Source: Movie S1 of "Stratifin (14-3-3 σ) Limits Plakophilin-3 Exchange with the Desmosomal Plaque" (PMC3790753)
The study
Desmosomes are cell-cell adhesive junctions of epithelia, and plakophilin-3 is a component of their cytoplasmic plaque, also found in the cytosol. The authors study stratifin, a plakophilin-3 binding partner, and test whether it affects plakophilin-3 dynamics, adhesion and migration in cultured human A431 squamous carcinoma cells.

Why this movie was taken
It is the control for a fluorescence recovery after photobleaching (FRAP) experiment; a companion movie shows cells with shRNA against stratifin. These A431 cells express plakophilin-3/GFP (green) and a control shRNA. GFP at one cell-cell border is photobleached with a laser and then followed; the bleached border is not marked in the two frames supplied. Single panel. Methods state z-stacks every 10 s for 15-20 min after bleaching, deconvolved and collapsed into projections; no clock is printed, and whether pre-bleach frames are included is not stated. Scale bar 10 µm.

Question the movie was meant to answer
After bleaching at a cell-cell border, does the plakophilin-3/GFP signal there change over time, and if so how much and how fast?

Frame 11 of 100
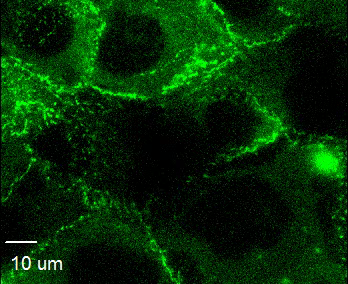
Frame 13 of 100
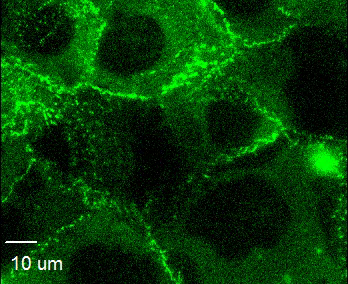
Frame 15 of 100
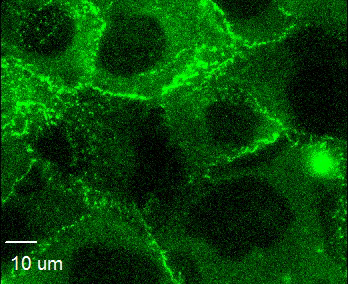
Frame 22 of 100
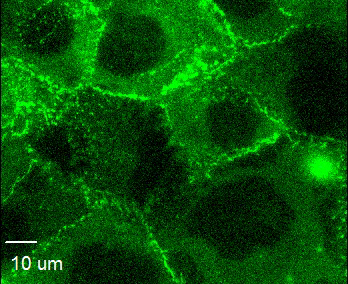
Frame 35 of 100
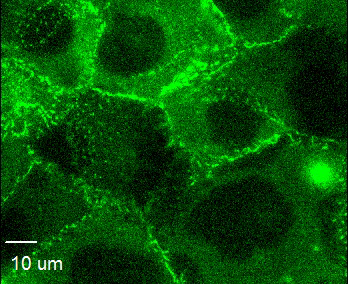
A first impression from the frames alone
Junctional recovery closely follows the depleted cytosolic pool. Seen: haze enters the bleached cytoplasm first, the border line follows within about a minute or so if frames are 10 s apart, and both level off well short of pre-bleach brightness. Inference: plaque binding may be fast enough that cytosolic supply and dilution set much of the curve. The raw incomplete recovery would then underestimate the exchangeable fraction. This matters for comparing knockdown cells: a stratifin effect on cytosolic amount or mobility could look like altered plaque binding.

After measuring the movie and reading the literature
Bleaching one border drained that cell's free protein
In both filmed cells (one control, one knockdown) the laser meant for one cell border also erased roughly a quarter to a half of the cell's glowing free junction protein, which must hold down the border's recovery, but whether that supply also sets the speed of recovery is not shown.

Plakophilin-3 sits in the desmosomal plaque and free in the cytosol. The first reader proposed that after bleaching the border closely follows a depleted cytosol. The depletion is real; the close following is not established, and the tests that could establish it (a small spot, a cytosol-only bleach, unclipped data) are unavailable.

What counts against the reading comes first. Haze before border is seen in the control movie but not in the knockdown movie, where the border stands out over almost black haze. The level-off 'well short of pre-bleach' cannot be quantified at the border, because 58% of control ridge pixels were saturated before bleaching. And the whole field, remote cells included, drops 32 grey levels at frame 11 and climbs back over ten frames in the control, with the same pattern in the other movie; this offset inflates raw recovery curves.

After removing it, depletion is plain in 2 of 2 cells. In the control, cytosol beside the border falls to 18% and climbs only to 51-53%, while the far end sinks to 54-63% depending on where it is read. Divided into tiles, the bleached cell keeps a median 60% of its signal in the control and 68% in the knockdown at frames 29-38. Remote tiles keep 99% and 100%; only 1 of 268 and 0 of 138 fall as low. Far-end tiles keep losing signal (6 of 8, 11 of 12) while near tiles do not (0 of 5, 0 of 8). That is redistribution of a reduced pool. In the knockdown cell it stays uneven.

It follows, by inference, that raw recovery understates exchange. By how much cannot be said here.

Timing is less certain. In the control, a border in instant equilibrium with local cytosol is rejected in 9 of 9 settings and 120 of 120 resamplings, with a lag rate near 0.33 per frame; simulated instant borders are recognised as such. In the knockdown, lag and instant cannot be told apart. In both, an exponential that ignores local cytosol fits best, so coupling is unproven, and similar half-times do not prove it. What paces the border is untested.

Near-border depletion is similar in the two movies and far-cell depletion differs; with one cell each, the stratifin comparison is neither undermined nor cleared.

The paper's text, Methods and Fig 5 and Figs 4 and 8 show no pool-loss correction in what I read; the authors state that cytosol recovered completely in separate, unshown tests. The pitfall is known: a ZAP70 study measured and corrected a 12% depletion, and a keratinocyte study separated junctional from cytoplasmic recovery. What is left is the size of the effect in these two recordings.

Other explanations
1. Very fast binding so cytosol alone sets the time course (first reader): 0.15. For: overlapping half-times in both cells; in S2 instant beats lag in 2 of 9 settings. Against: rejected in S1; the cytosol-free exponential fits better than instant in 9 of 9 settings in both; order not repeated in S2.
2. Whole-field offset creates the recovery: real and large in raw curves, but not all of it (0.03 as sole cause). Ridge minus cytosol, which cancels offset, rises 14 to 59 (S1) and 9 to 83 (S2). Its origin (camera bias or processing) is untested.
3. Acquisition bleaching or focus drift explains the cytosolic loss: 0.03. Remote tiles stay at 0.98-1.01 by frames 56-65. Against my reading: two hand-picked neighbour patches fell about 12-15% after background subtraction; one neighbour lies near the bleach edge.
4. Stable non-exchanging plaque pool (authors): compatible, untested here, about 0.6 that it exists alongside depletion.
5. Depletion explains 42% versus 60% in knockdown: 0.15. Near-border depletion is similar (51-53% versus 43-51%), far-cell depletion differs (54-63% versus 74-76% remaining); one cell each cannot decide. The deltaSL mutant result argues for a binding effect.
6. Second cell at the border supplies protein: not separable; its cytosol is dim in both movies.

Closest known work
Nearest in principle, opened: PMC6397226, ZAP70-GFP FRAP: bleach pulse depleted the cytosolic pool by about 12%, curves divided by 0.88/0.85, and diffusive supply noted as a confounder. Same: depletion measured as a FRAP error. Differs: T-cell membrane, TIRF, smaller loss, corrected.
Nearest in system, opened: PMC3747223, keratinocyte junction FRAP: profiles across the junction separate junction-specific recovery from cytoplasmic diffusion (E-cadherin). Differs: not plakophilin-3; no depletion measure in passages read.
PMC4601390 (opened): dystrophin FRAP, cytoplasmic, dynamic-bound and stable-bound pools separated. Differs: muscle.
PMC3790753 (source, opened): same cells; depletion not reported in passages read.
PMC8205911, PMC1635038, PMC6451077: search abstracts only, reaction-diffusion FRAP theory.
Left as new: only the size and whole-cell spread of depletion in these two plakophilin-3 recordings. No plakophilin depletion measurement appeared in my searches, which cover open papers only.

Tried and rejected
Adding the offset back to zero-clipped pixels gave a false floor (S2 region of interest unusable); replaced by censored-noise inversion and later fit starts. Movie region-of-interest plateaus (raw, about 61-65% in both) not compared with the published 42/60%, because of clipping. Note this went against the paper's difference between conditions, but is not reliable. Free black level in S2 gave -50; not used. Withdrawn from my first draft: the rescaled '75-80% exchange' figure (needs unsaturated pre-bleach data and 13-cell depletion), the claim that S2 rejects instant tracking against a lag model, and 'controls lose 0-12%' (one patch lost about 15%). Approximate published box coordinates were read by eye from Fig 5C.

